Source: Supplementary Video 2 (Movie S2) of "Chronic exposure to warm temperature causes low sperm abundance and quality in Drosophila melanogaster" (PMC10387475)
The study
The authors keep adult Drosophila melanogaster males at 18 °C, 25 °C or 29 °C for up to 20 days and examine sperm production, sperm transfer to females and fertility.

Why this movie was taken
It is one of three matching movies, one per male temperature. By file order and caption this is the 25 °C (control) one, described as 20 days; no temperature is printed in the frames. The males carry ProtB-GFP (sperm nuclei) and dj-GFP (sperm tails), so their sperm are green; the y w females they were paired with carry no sperm label. Organs were freshly dissected from a female into Grace's medium and filmed at once, unfixed, on a fluorescence zoom microscope. Single panel, GFP channel only. Arrows mark the two spermathecae and the asterisk marks the seminal receptacle (both sperm storage organs); other green structures are not identified. The printed clock runs from 0 to 20.446 s over 63 frames, about 0.33 s apart on average. Scale bar 100 µm.

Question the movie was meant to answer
Is there green sperm in the female storage organs, and does it move, and how?

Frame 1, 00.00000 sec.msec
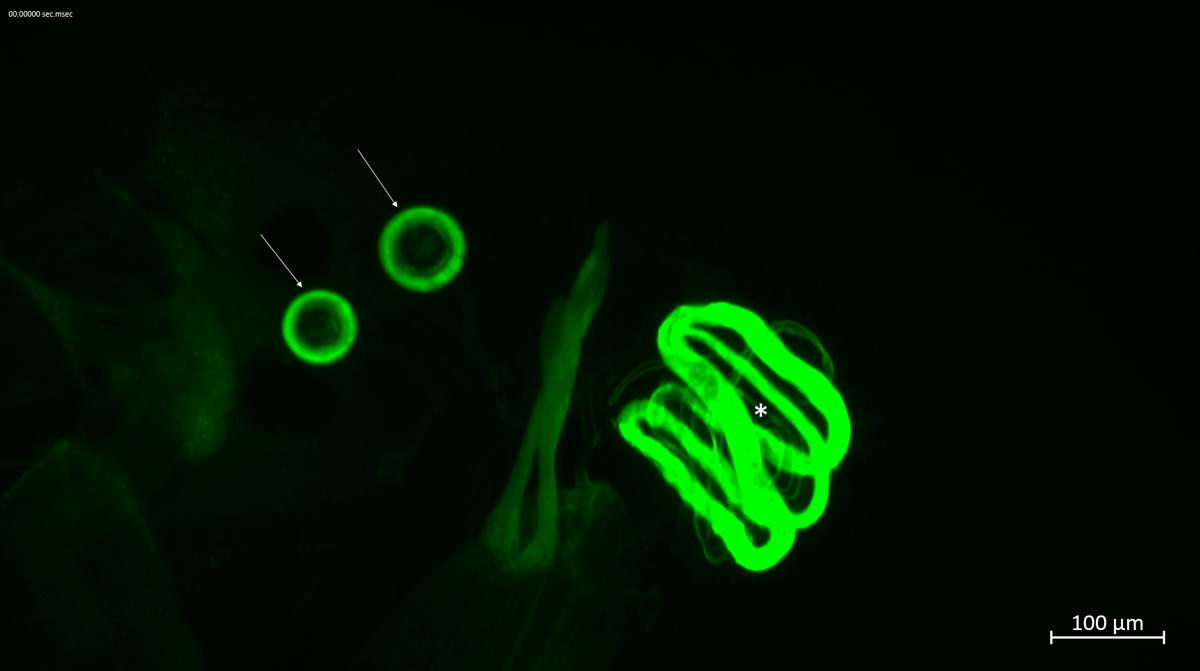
A mated female Drosophila stores sperm in two kinds of organ: the seminal receptacle, a long, blind-ended tubule folded into tight loops and wrapped in circular muscle, and a pair of spermathecae, chitinized capsules on muscular ducts [PMC10847118, PMC7137968]. From other work, sperm about 1.8 mm long enter these organs soon after mating and swim tail first in the tract and receptacle [PMC3098850]. Stored sperm must stay alive and motile to reach an egg. Here the male's temperature history is being tested: did his sperm reach storage, and do they still beat?

The receptacle is heavily loaded. Its folded lumen is filled with signal along nearly all visible loops, so this male, apparently the 25 °C control, made and transferred many sperm. dj-GFP in the long tails probably supplies most of this light; packing and saturation hide single tails and ProtB-GFP heads. Both spermathecae appear as bright rings with dim centres, as expected if sperm coil around the inside of the capsule. Cuticle alone is an unlikely source: in the matching 29 °C movie, a capsule with fewer than ten sperm glows roughly a fifth as brightly as its loaded partner, or less. Faint thin loops beside the receptacle could be tracheae or stray sperm. Filling shows successful transfer and storage; motility needs the coming frames.

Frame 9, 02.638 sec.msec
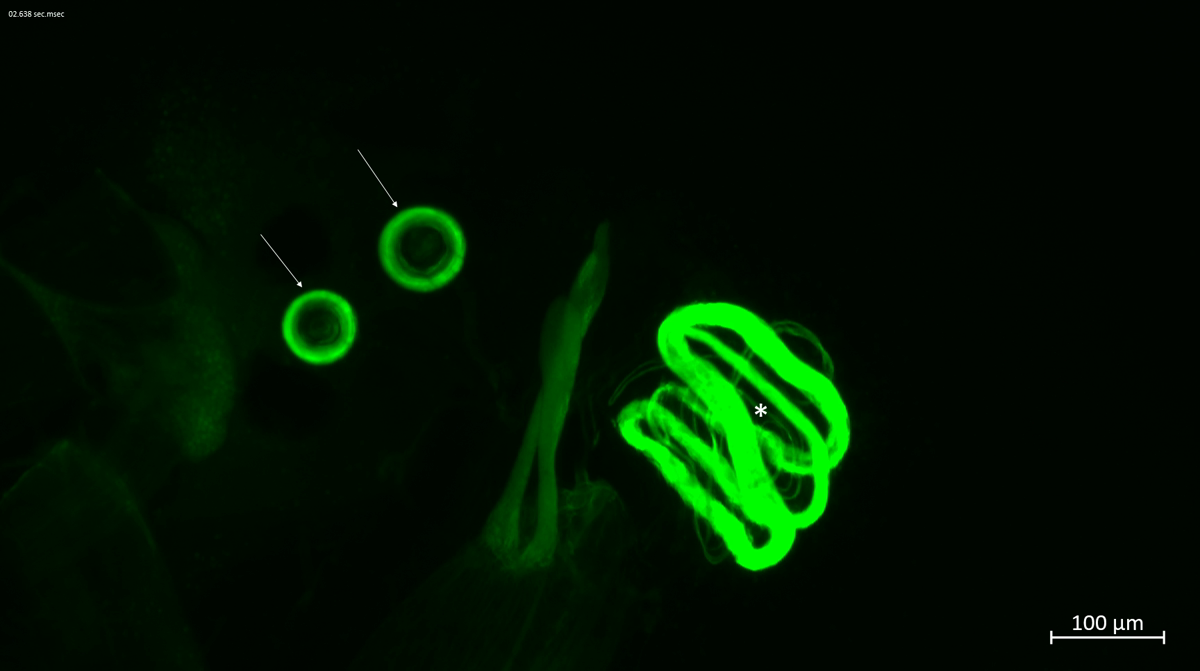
The stored sperm are moving in all three organs, so at least part of this male's sperm is alive. In each spermatheca, bright arcs of dj-GFP tails travel around the inner face of the ring while its outline stays fixed. In the capsule nearer the receptacle they advance about 20° per frame, a full turn in roughly 6 s, or some 20 µm/s; the farther capsule circulates at a similar rate and in the same sense as viewed. A sclerotized capsule cannot easily squeeze its contents, so beating flagella are the likely motor.

In the receptacle the loops keep their outline while their contents rearrange. A dim patch in the thick limb beside the asterisk begins to fill, small gaps farther along open and close, and streaky gaps appear near the outer bend. In the slender limb, patches of tails drift from the upper fold toward the outer bend at roughly 10 µm/s, so movement there has a direction. Neighbouring tissue stays still, which argues against drift or refocusing. Muscle could also push sperm in this organ, though no loop visibly constricts. Individual beats, about 13 per second in the fastest uterine sperm [PMC9915733], are too fast for these frames. The thin loops beside the receptacle hold still, which favours tracheae.

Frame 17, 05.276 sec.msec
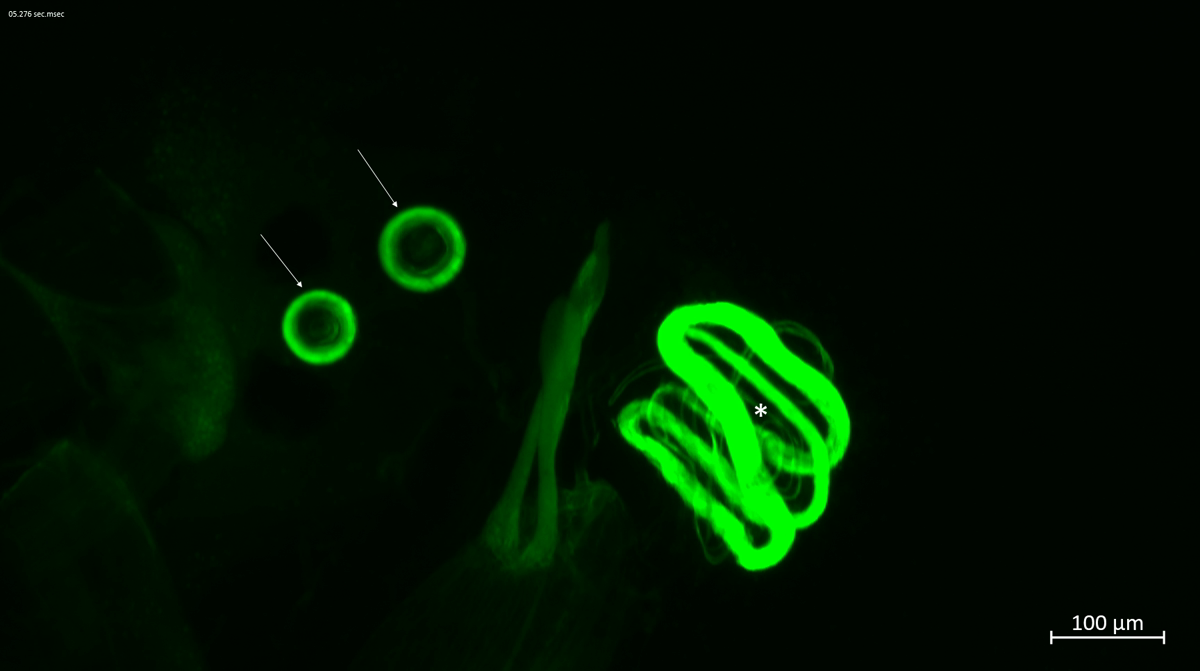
The stored sperm keep redistributing inside the receptacle, so the motion is sustained. In the thick limb beside the asterisk, the mottled stretch near the upper fold fills within about 1.3 s into a smooth, dense column of dj-GFP tails. Farther along the same limb, just before the lower bend, the column becomes patchy. The inner loop beside the outermost limb, on the side away from the asterisk, slowly dims, and the outermost limb itself thins slightly and keeps a scalloped edge. Dense bundles are therefore gathering in some stretches while others empty, although saturated signal hides how many tails move.

Direction is clear in the slender limb: patches of tails continue from the upper fold toward the outer bend at about 11–14 µm/s, and similar patches run on through the thinner limb leading to the lower bend. The thick limb keeps its width, about 27 µm, as its upper stretch fills, which favours sperm swimming in over a local squeeze, although the unlabelled wall is invisible and mild contraction elsewhere remains possible.

In both spermathecae, arcs of tails keep circling inside a fixed ring at the same pace and in the same sense. Steady circulation within a stiff capsule is the clearest sign here of self-driven sperm.

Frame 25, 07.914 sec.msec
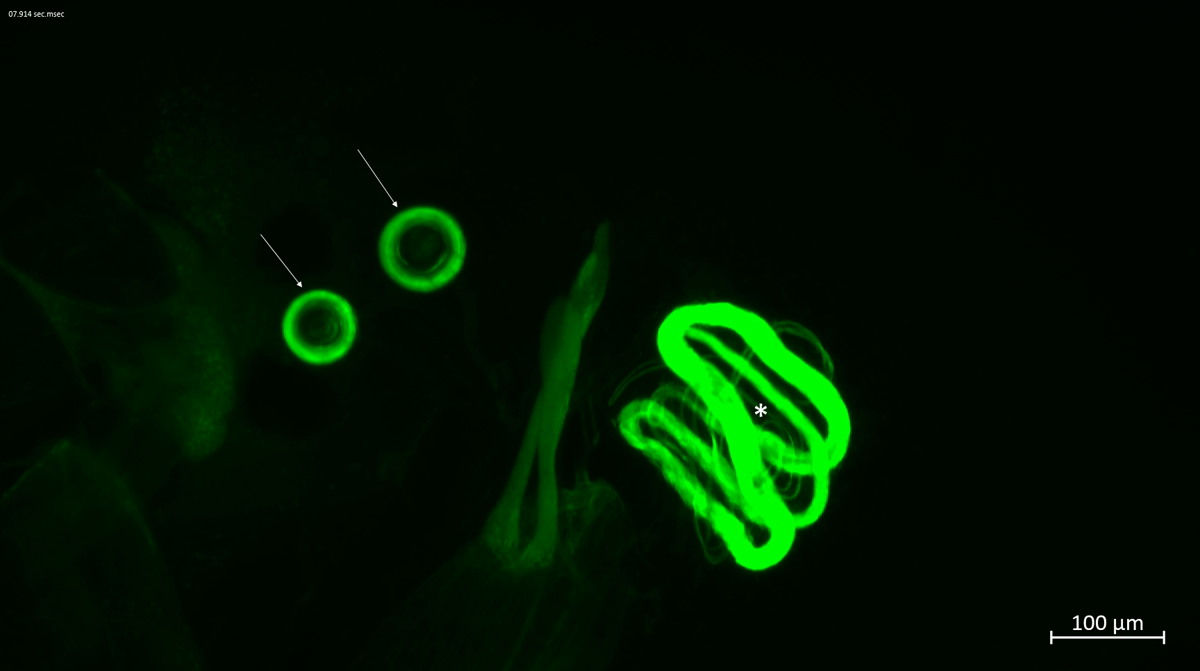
The stored sperm begin to loosen where they had just packed together, while other loops drain further. In the thick limb beside the asterisk, small dim spots reappear just below the upper fold and spread over about a second and a half, but they still occupy only about a tenth of that stretch. A larger gap opens just before the lower bend. The upper half of the outermost limb, on the opposite side, loses about a quarter of its dj-GFP signal and breaks into streaks, and the inner loop beside it becomes fainter still. The lower bend and the upper fold stay densely filled.

Patches of tails still travel along the slender limb from the upper fold toward the outer bend, and on toward the lower bend, at roughly 10–14 µm/s. Sperm are therefore probably moving along the tubule as well as sliding apart within it, though which end is the uterine one cannot be told. Gaps opening in several limbs at once could also reflect a relaxing muscular wall.

In both spermathecae the arcs keep circling inside their fixed rings. In the farther capsule a compact bright spot joins them around 7 s and moves the same way, perhaps a dense cluster of sperm.

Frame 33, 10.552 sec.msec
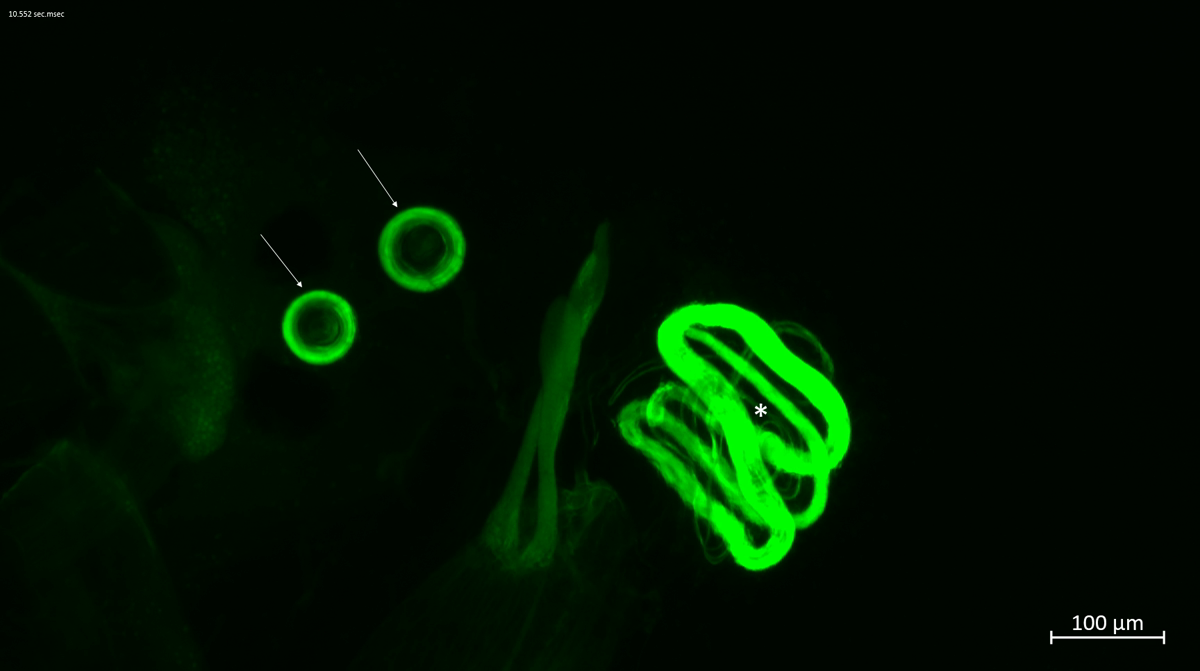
The stored sperm now surge along part of the tubule. From about 8.2 s the short curved loop below the asterisk fills within two or three frames, first at its outer-bend end and then next to the thick limb. Over about a second, the faint inner loop on the other side of that limb fills too, starting at the end beside the thick limb and advancing around its upper bend toward the outermost limb, roughly 50 µm. The two are probably one stretch of tubule passing beneath the thick limb, so a dense mass of dj-GFP tails seems to have moved through it from the outer-bend side.

The ordered advance fits bulk transport, and it argues against a fold merely shifting into focus; neighbouring tissue also stays still. At about 50 µm/s the front is several times faster than the patches in the slender limb, which suggests a pulse from the circular muscle of the wall, although collectively swimming sperm could also do it. The lower bend then starts to open into streaks, and gaps grow in the thick limb, so sperm are leaving some stretches as others fill.

In the spermathecae, circulation continues at its usual pace through the surge, so whatever pushed sperm in the receptacle did not disturb these separate capsules.

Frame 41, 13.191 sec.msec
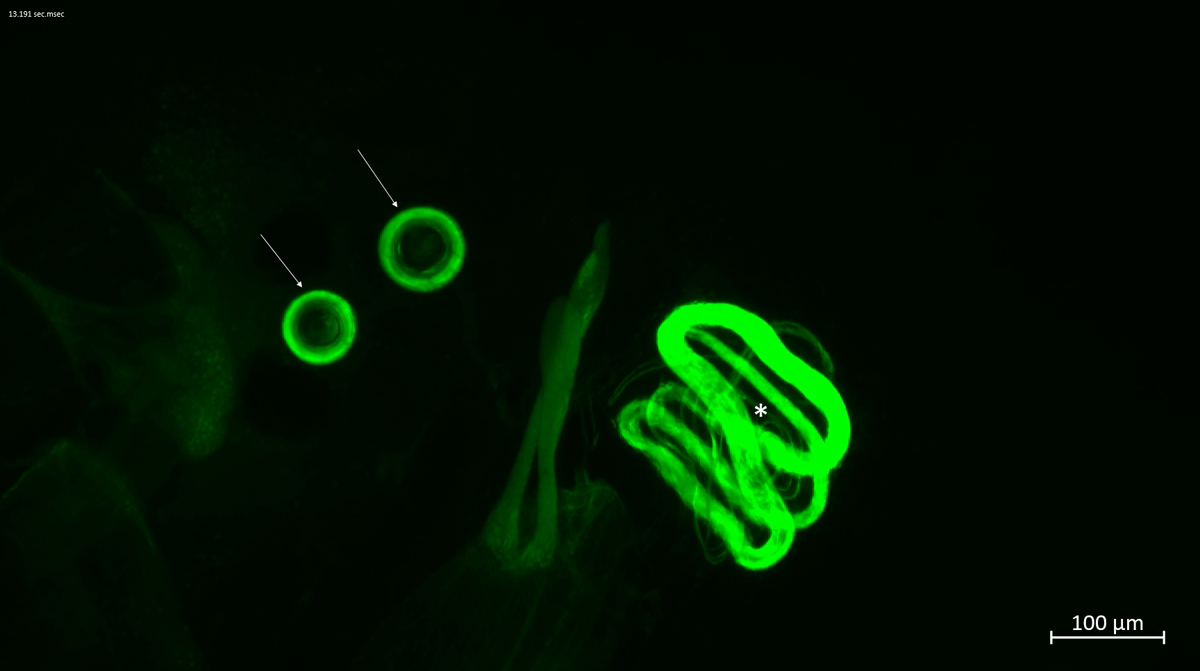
The stored sperm thin out across much of the receptacle after the surge, without a second abrupt shift. In the thick limb beside the asterisk, gaps multiply over about two seconds: they cover over half of the stretch below the upper fold by 11.5 s and about two-thirds of the stretch before the lower bend by 13 s. The lower bend opens into streaks along with it, and the lower half of the outermost limb dims by about a tenth rather than taking up what these stretches lose. In the slender limb, the end next to the upper fold also starts to fade.

The thick limb keeps its width while fine gaps open inside it. That fits dj-GFP tails bending, sliding apart and moving away, probably by flagellar beating, better than a squeeze. Bleaching is a poor explanation, because the spermathecal rings keep their brightness. The short loop below the asterisk stays packed, and the inner loop that filled in the surge remains occupied but more diffuse, so the delivery was not immediately undone. Slow thinning and the fast pulse may therefore have different drivers.

In both spermathecae the arcs of tails continue to circle, about one turn every 6 s, inside fixed rings.

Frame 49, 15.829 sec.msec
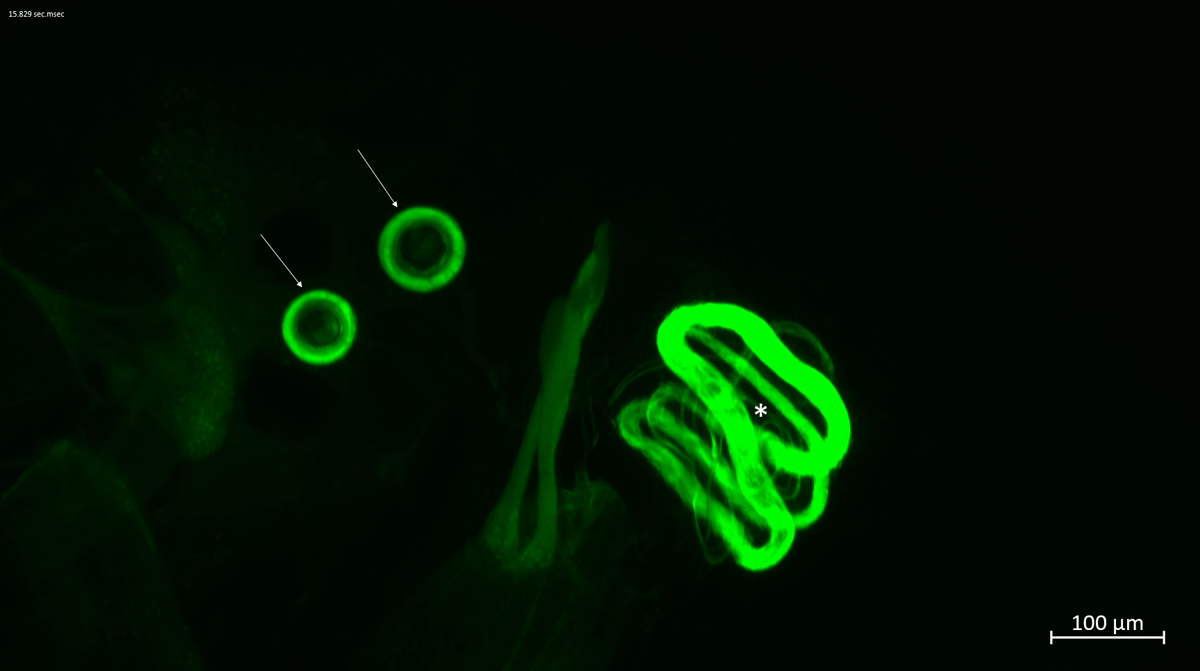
The stored sperm partly close up again in the upper stretch of the thick limb beside the asterisk, while the rest of the receptacle stays loose. By about 14.5 s the many fine gaps of dj-GFP tails below the upper fold shrink to roughly half their earlier area; then a large dim patch forms there and some looseness returns. The stretch before the lower bend recovers much less. The limb's outer margins hardly move, so its sperm rearrange inside a tube of steady width, which gives no support to a squeeze here.

Elsewhere sperm keep leaving. The outermost limb on the opposite side becomes dimmer and streakier, and the inner loop filled by the surge fades slowly. In the slender limb, an emptying edge advances about 14 µm from the upper fold toward the outer bend, the same way its patches of tails still drift at about 7 µm/s. That pairing suggests sperm in this limb are moving off along the tubule, with few replacing them at the upper end. The broad upper fold is saturated, so exchange there is hidden.

In both spermathecae the arcs keep circling. The brightening in the farther capsule is part of this circulation, as denser groups of tails pass one side.

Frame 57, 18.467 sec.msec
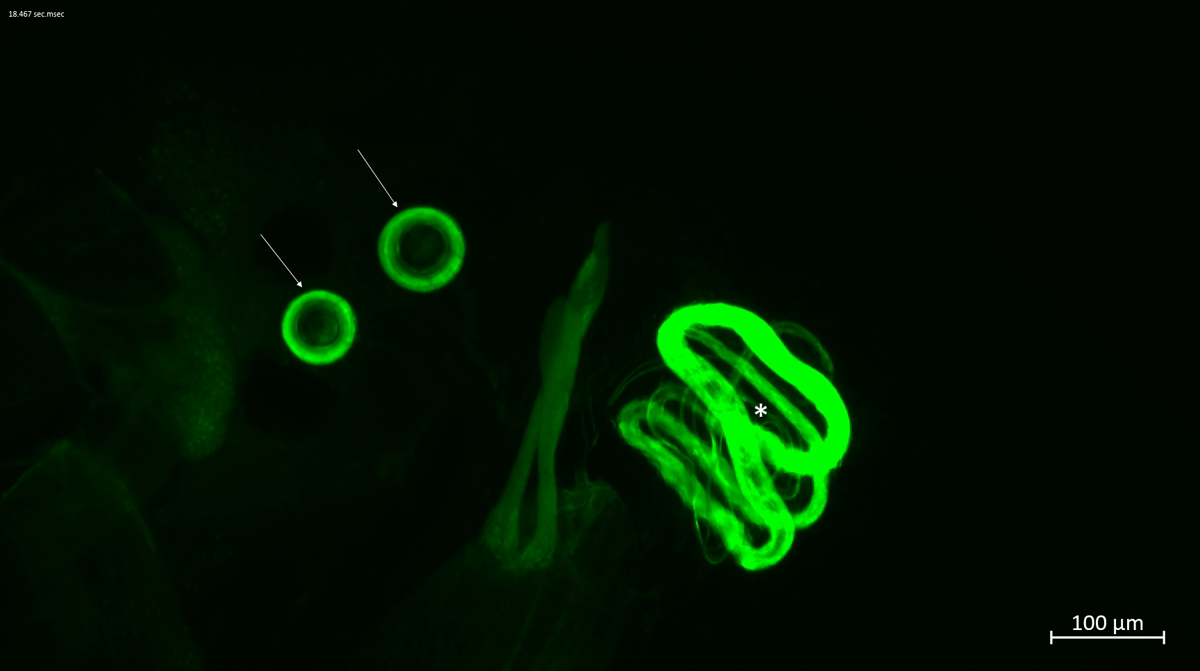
The stored sperm thin further, and two stretches empty clearly. The inner loop that the surge had filled loses about a quarter of its remaining dj-GFP signal between 15.8 and 17.2 s and falls below its level before the surge, so that delivery lasted only about eight seconds; the short loop below the asterisk, in contrast, stays packed. In the slender limb, the emptying edge advances another 15 µm from the upper fold toward the outer bend, and the depleted part shows two parallel strands where its centre has cleared.

The lower bend, already streaked, loosens more: by about 17.5 s its densest mass gives way to a long central gap, while the lower half of the outermost limb breaks into uneven clumps. Gaps persist in the thick limb beside the asterisk with little overall change. These changes run at different times in different stretches, which fits sperm sliding and swimming apart locally, although a slow muscular wave is not excluded. The broad upper fold stays saturated, so movement there would be hidden.

In both spermathecae arcs of tails still circle inside fixed rings at the same pace. Fading on one side of the farther capsule is the passage of a denser group, not a loss of sperm.

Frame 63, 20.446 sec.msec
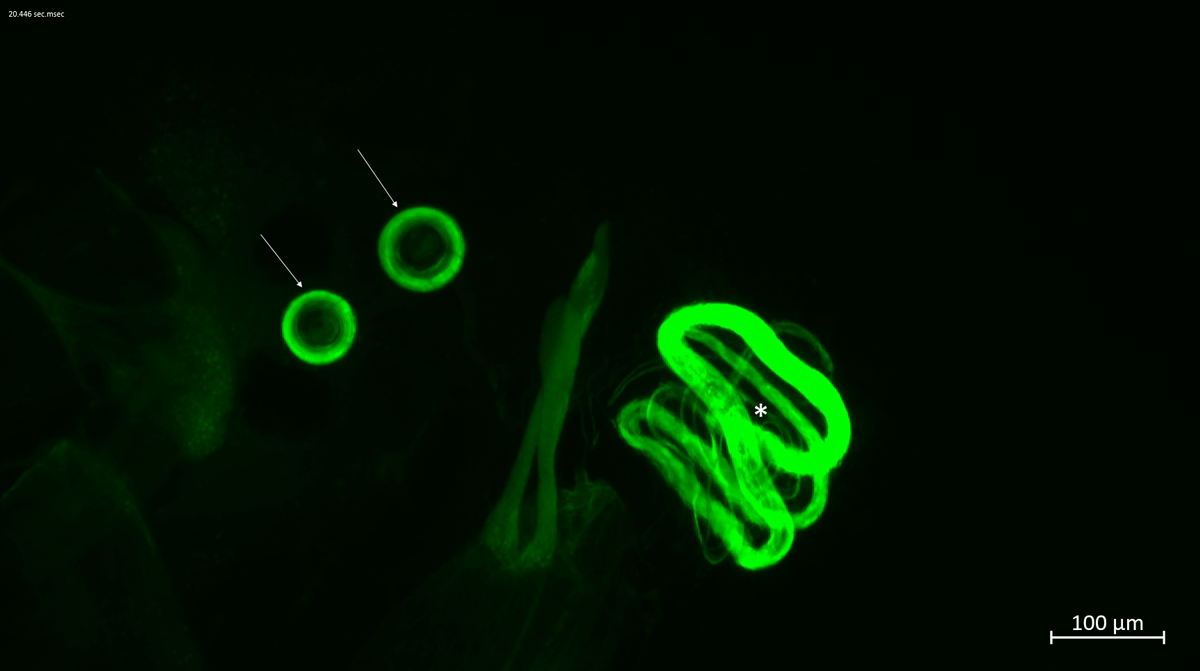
The stored sperm are still rearranging as the movie ends, without another abrupt surge. In the thick limb beside the asterisk, the few large gaps break up over about a second into many fine ones, below the upper fold and before the lower bend alike. The lower bend closes slightly but stays streaked, the upper half of the outermost limb dims again, and its lower half changes little. In the slender limb the emptying edge goes on advancing from the upper fold, by then some 65 µm along, so this limb ends clearly depleted at that end.

Fine, shifting gaps within a limb of steady width fit dj-GFP tails beating and sliding, with wall muscle possibly adding faster pushes. Over 20 s, this male's sperm are clearly present and mobile in the receptacle, very probably by their own beating, and they have shifted along the tubule rather than only shuffling in place. Since other stretches dim while the short loop below the asterisk stays full, fading of the label alone cannot explain the change.

Both spermathecae also hold moving sperm: arcs of tails are still circling at about one turn every 6 s, the pace seen from the start. Such steady circulation inside stiff capsules is strong evidence that the sperm themselves are motile.

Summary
A mated female stores sperm in the coiled seminal receptacle and the paired spermathecae, where they must stay alive to fertilize eggs. This male's sperm fill most of the receptacle and line both spermathecae, so he made and transferred many. In both spermathecae, arcs of dj-GFP tails circle steadily for the whole 20 s, about one turn every 6 s (roughly 20 µm/s), inside rings that do not move. In the receptacle the loops stay in place while tails rearrange inside them. The upper stretch of the thick limb beside the asterisk packs into a dense column by about 4 s, loosens to a maximum near 11.5 s, partly closes by 14.5 s and is finely mottled by 20 s. From 8.2 s a dense mass fills the short loop below the asterisk and then, over about a second, advances along the inner loop, which empties again by 17 s. In the slender limb, patches drift from the upper fold toward the outer bend at about 10 µm/s for much of the movie, and its upper end later empties. Flagellar beating probably drives the circulation and the fine rearrangement, while the unlabelled muscular wall may add the fast surge.

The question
The movie answers yes for all three organs: sperm are present and they move. In the receptacle they move as crowded bundles that pack, loosen and travel along some limbs; compare the thick limb at 0, 4, 11.5, 14.5 and 20.4 s. In the spermathecae they circulate in one sense. The cuticle can supply only a small part of the ring light, since in the 29 °C movie a capsule with fewer than ten sperm is very faint beside a loaded one. Beating is the likeliest cause, especially inside the stiff capsules, but single tails and beats are not resolved at about three frames per second, and in the receptacle muscle could contribute. In other work, stored sperm that lost motility clumped in one part of the receptacle [PMC3210755], which is not seen here. This movie alone cannot show a temperature effect, which needs more females at each temperature.

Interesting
First, sperm in both spermathecae circle the same way as viewed and at nearly the same speed. I am sure of the circulation, less sure whether each arc is a travelling group of sperm or a wave passing along coiled tails. High-speed imaging of sparsely labelled tails would separate these, and more females would show whether the sense is fixed.

Second, the surge at 8.2–9.5 s could be a muscular pulse. I am fairly sure of transport, because the filling advances in order along the loop, but unsure of its cause. Faster volumetric imaging with labelled female muscle or a calcium sensor, with and without muscle inhibition, would test this.

Third, sperm leave several limbs. The outermost limb loses about a third of its signal and the slender limb empties from its upper end, while the short loop below the asterisk fills and stays full. Bleaching is unlikely, because the spermathecal rings keep their brightness. Where these sperm go is unknown, since the broad upper fold is saturated. Photoactivating a small group and imaging below saturation would trace them.

